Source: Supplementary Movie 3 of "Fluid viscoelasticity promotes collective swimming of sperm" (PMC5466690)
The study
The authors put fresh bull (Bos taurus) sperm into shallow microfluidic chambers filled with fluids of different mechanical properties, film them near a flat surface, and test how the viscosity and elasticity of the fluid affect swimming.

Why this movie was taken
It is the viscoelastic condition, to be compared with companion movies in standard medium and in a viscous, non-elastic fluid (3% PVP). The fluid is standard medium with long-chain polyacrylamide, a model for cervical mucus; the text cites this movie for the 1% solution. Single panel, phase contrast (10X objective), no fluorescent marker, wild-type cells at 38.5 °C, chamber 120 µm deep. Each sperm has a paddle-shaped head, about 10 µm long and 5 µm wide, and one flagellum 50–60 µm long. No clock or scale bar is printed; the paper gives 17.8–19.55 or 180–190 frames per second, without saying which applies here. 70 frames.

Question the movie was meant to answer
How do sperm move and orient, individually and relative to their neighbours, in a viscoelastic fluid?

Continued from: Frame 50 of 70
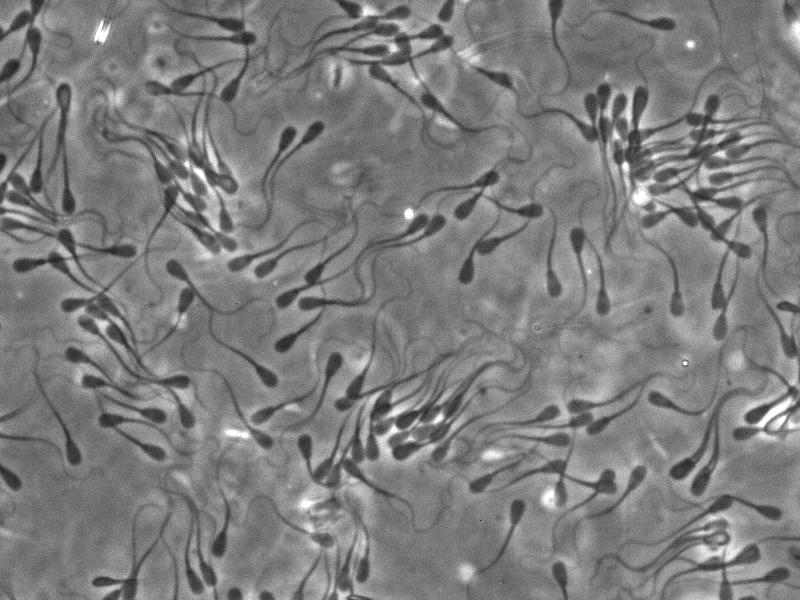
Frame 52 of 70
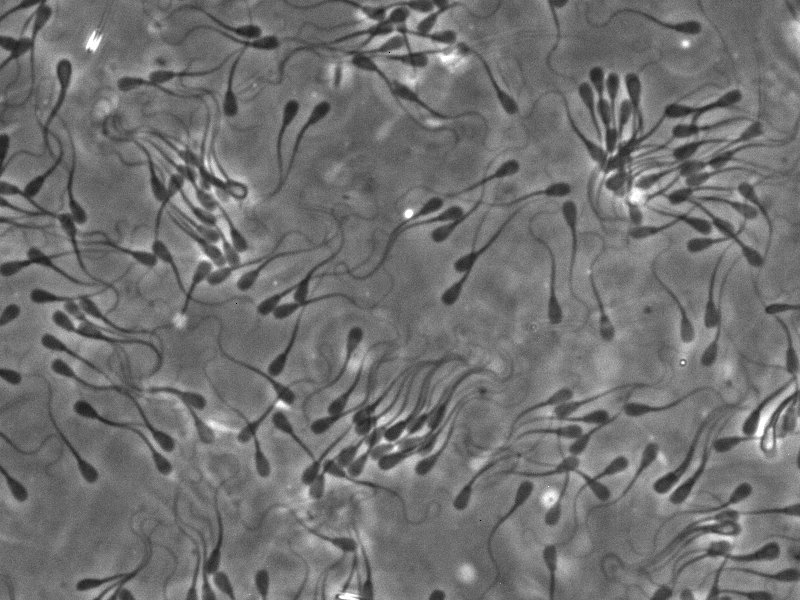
The nine-cell row is keeping its beat coordinated while contact at its front sorts its neighbours. The row gains less than one head length, slightly behind nearby free swimmers, yet its flagella form closely matching, regularly offset waves, the clearest sign here of similar beat phase. Two downward-facing sperm beside its front swing toward its heading, suggesting recruitment. The contrary sperm there rotates the other way, straightens its bent flagellum and swims clear. Steric contact probably produces both turns, with fluid coupling possibly stabilising the shared heading.

In more open fluid, two left-facing sperm above narrow the gap between their heads, and farther right two others fall into line, the leader's flagellum beneath the follower's head. Neither approach needs crowding, but converging paths remain possible. An antiparallel sperm slides past the central pair without turning.

The four upward cells keep advancing abreast from the upper-right jam.

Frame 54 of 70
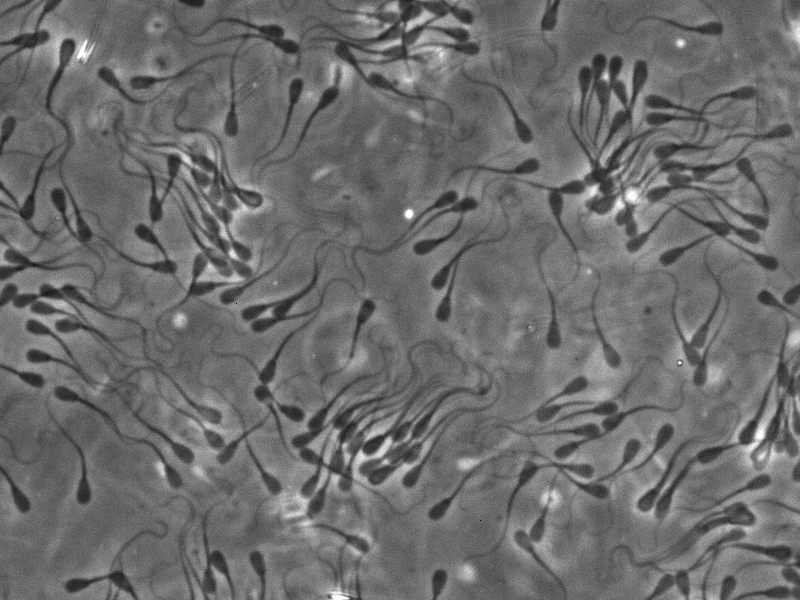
Sperm are still being recruited into shared headings, even outside the dense jams. Above the nine-cell row, a steeply descending sperm swings toward its two left-facing neighbours and settles between and just behind them, its flagellum curving alongside theirs. Elastic or hydrodynamic torque could turn it, but the heads nearly touch, and normal head yaw could contribute over so few beats.

At the right, descending sperm bring their heads together while their flagella remain well apart and curve in opposite directions. Tail-to-tail coupling is therefore unlikely there, and converging paths may explain the approach.

The contrary sperm released from the nine-cell row advances more than one head length until it meets a descending head, which stops advancing. Another contrary cell crosses the row's front without turning. Contact thus slows some cells and reorients others. The row itself advances slightly under one head length with its flagella still in matching waves.

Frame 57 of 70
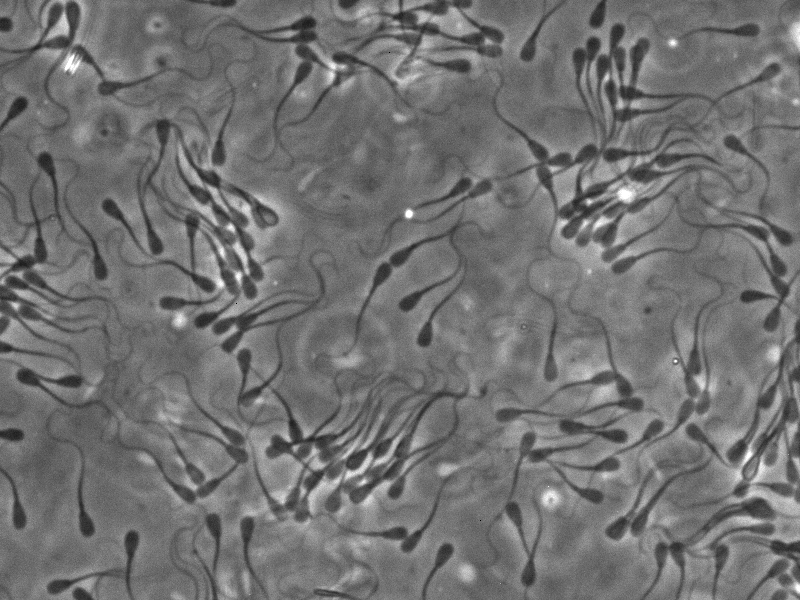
Escape from the upper-right jam restores order: left-facing sperm that had been tangled with the upward-facing cells emerge as a stacked row, heads side by side and flagella in similar curves. The upward cells advance about one head length the other way. As the groups separate, each clears itself of misaligned neighbours. Just below, a follower covers nearly twice its neighbour's distance and draws up beside the row. Reduced drag near other swimmers could help it catch up, but its neighbour may simply be slowed.

Among the three descending sperm at the right, the flagella now curve more alike and two lie close together, so my doubt about tail coupling applied only to their approach; here, head proximity precedes flagellar alignment.

Near the centre, two companions' heads point apart in open fluid while their flagella still converge behind them. A neighbouring head swings from side to side between successive frames, so this looks more like head yaw over the beat than lost companionship. At the lower right, antiparallel cells slide between one another without turning, again consistent with alignment that guides cells along a shared axis without selecting direction.

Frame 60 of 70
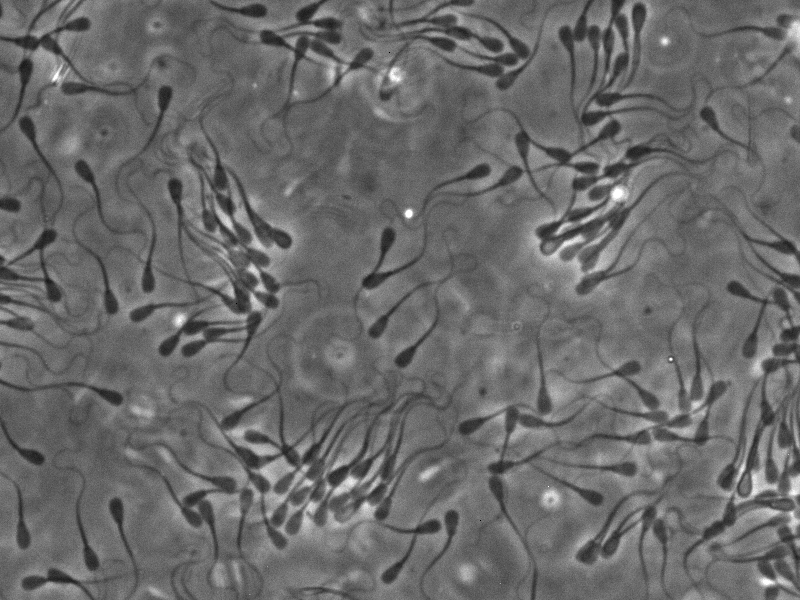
The sperm are regaining alignment in open fluid while steep traffic divides another small group. Near the centre, the two companions whose heads had splayed now both face down and left, side by side, their flagella in similar curves. Their return to a shared heading supports transient head yaw as the cause of the splay, though hydrodynamic or elastic coupling may have helped correct a disturbance. Just above them, two antiparallel sperm cross heads and separate without joining.

At the right, an upward-swimming sperm threads between the three descending heads, separating the leader from the other two, yet all three keep facing down. Nearby, an up-left-facing sperm swings left and slows almost head-to-head with a right-facing one, probably through contact or compressed polymer.

The nine-cell row advances slightly under one head length with its flagella still in closely matching waves, while a free swimmer at upper left covers over one and a half. Coordination again outlasts speed in the crowd, though elasticity's role remains untested here.

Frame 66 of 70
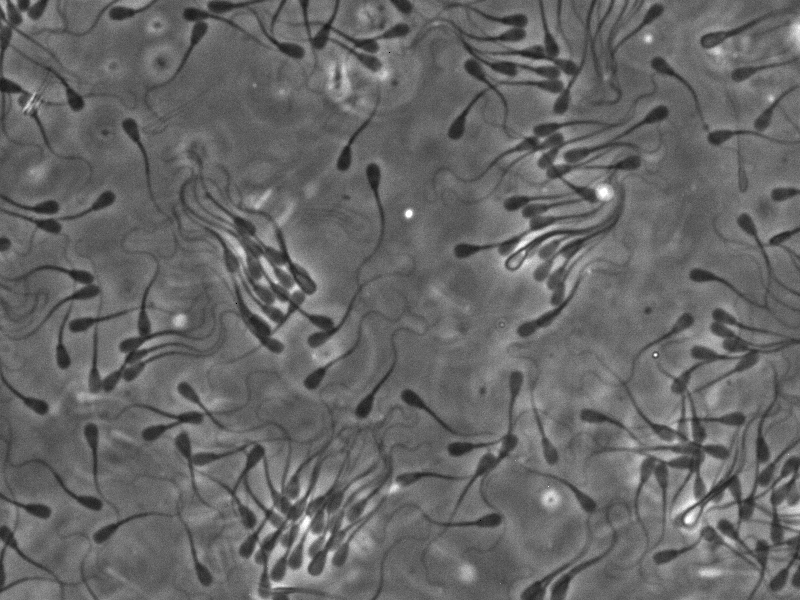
Sperm groups are leaving collisions as cleaner, more coherent units. The row left of centre advances about two head lengths with heads packed and flagella gathered into one bundle of nearly parallel curves. The left-facing sperm beneath it swim clear in the opposite direction, still stacked together. Steric contact probably did the sorting, while polymer stress or hydrodynamic coupling may keep each set parallel afterwards.

The central pair shows the limit: both keep their heading over about three head lengths or more, but one lags and the gap widens. The sperm that crossed heads above them now swims beside the leader, until its head meets the row's front. A shared path could explain this looser grouping.

At the lower right, right-facing sperm pack across the descending trio in parallel files. Its two trailing members slow to just over one head length, while the leader, already separated from them, covers about two. A left-facing cell slips through and emerges on its heading. The upward cells leave the field with tails still in matching waves, so order acquired in a jam survives release.

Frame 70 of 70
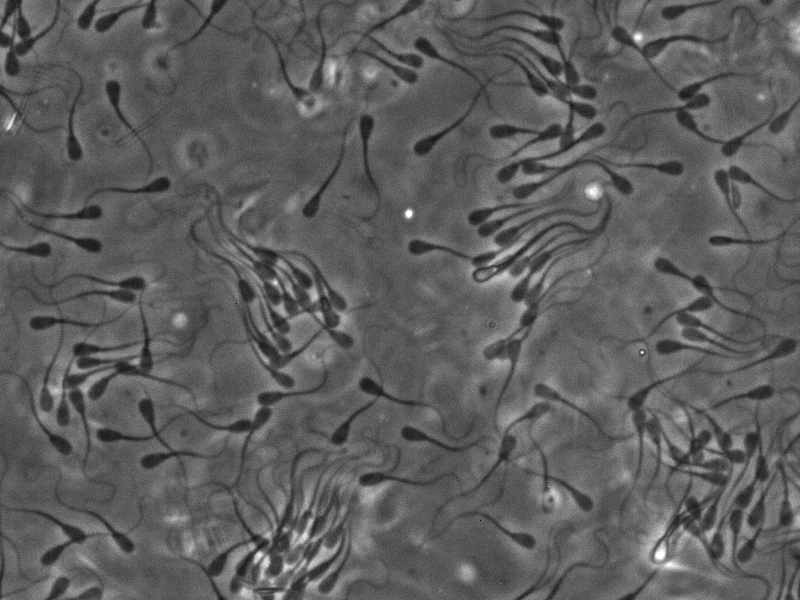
The groups end the movie still coordinated, although encounters keep reshaping them. At the lower right, a right-facing sperm meets a stack of left-facing cells head-on. It slows to roughly one head length while a free neighbour covers about two. The nearest left-facing sperm swings upward and leaves the stack, but the others stay parallel with closely matching flagella. Steric contact probably peels off this edge cell, while polymer stress or hydrodynamic coupling may keep the rest aligned.

The row left of centre advances about one and a half head lengths. A sperm crosses its front without joining, and the row's heads spread while its flagella remain bundled, again arguing against head-to-head adhesion. The large downward-facing group reaches the edge of the field and its leaders begin to leave, its flagella still in similar waves.

Overall, these sperm form dynamic, locally aligned groups without a shared global direction. That fits elastic coupling in mucus-like fluid, but only comparison with the standard and viscous fluids can show that elasticity is responsible.

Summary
Dynein-driven flagellar bending pushes each bull sperm head-first near the surface, and fluid stresses and contact couple neighbours. The movie has no clock; the plausible swimming speed of roughly 100 µm/s favours the slower frame rate, so it lasts about 3.7 s.

At the start, small aligned groups and single cells face many directions. By frame 7 (about 0.3 s), pairs have turned nearly parallel, and by frame 18 (0.9 s) compact groups advance with heads together and tails gathered. From frames 20 to 35 (1.0–1.8 s), groups collide and interpenetrate; crowding slows cells, but most keep their headings, although crossing traffic splits the central group. By frame 35 (1.8 s), a staggered row of about nine sperm has emerged from a jumbled cluster. From frames 48 to 54 (2.5–2.8 s), some cells turn to join groups while contrary cells slip free. At frame 70, several large groups remain coordinated without a shared global direction. Contact, polymer stress and hydrodynamic coupling probably all contribute.

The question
The movie answers the descriptive question clearly for this fluid. Individual sperm swim head-first, mostly with a nearly straight proximal flagellum, and change direction mainly during encounters. Neighbours often align and travel as dynamic groups, which exchange members, divide and re-form (frames 7–18, 31–40, 48–57). Among tracked cells about 11–18 µm apart, some 70% of pairs share a heading within 30°; beyond about 45 µm alignment is near random. Tracked cells in crowds swim about 15% slower than isolated ones, so grouping brings no speed gain, as later work on bull sperm also reports [PMC9535079]. Passing cells usually separate, which argues against strong adhesion.

The causal question is answered in part by the companion movies. In standard medium and in PVP, only about 25% of pairs at the same spacing share a heading, and close pairs last less often: about 25–36% remain together after six frames, against 71% here. Those movies hold fewer cells, but where local crowding is similar, about half of close pairs align here and 18–30% there. Crowding or viscosity alone therefore does not explain the groups, which supports viscoelasticity. One movie per fluid, possible differences in frame rate and the loss of tracks in dense groups limit this, and the comparison does not separate polymer stress from a polymer-altered beat or closer swimming to the wall.

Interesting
1. Within rows, flagella form regularly offset waves (frames 52 and 70). This could mean beat synchronization, with phase set by each cell's position. I am confident of the matched shapes, but less so of phase locking: the close-up movie in this fluid suggests a beat near 8 Hz, leaving only about two frames per beat here, and another paper notes that flagella in such clusters are not necessarily synchronized [PMC6197292]. Filming above 200 frames per second and tracking phase before and after cells join would test it.

2. Antiparallel sperm slide along neighbouring flagella without reversing (frames 31–35, 57), while groups retain cells that share their heading. Alignment may thus set an axis, with swimming itself sorting cells by polarity. I am moderately confident; scoring outcomes against encounter angle in all three fluids would test it.

3. Some heads in packed groups look hollow, with a dark rim around a bright centre (frames 52–57 and 70). They could be mistaken for a hairpin-bent midpiece, but at least one at a row's edge turns back into an ordinary solid head between frames 57 and 61. Crowding may therefore tilt heads or lift them from the focal plane, letting cells slip over one another. I am moderately confident for that cell and less so for the brightest one, at frame 70. Filming at two focal depths would test it.

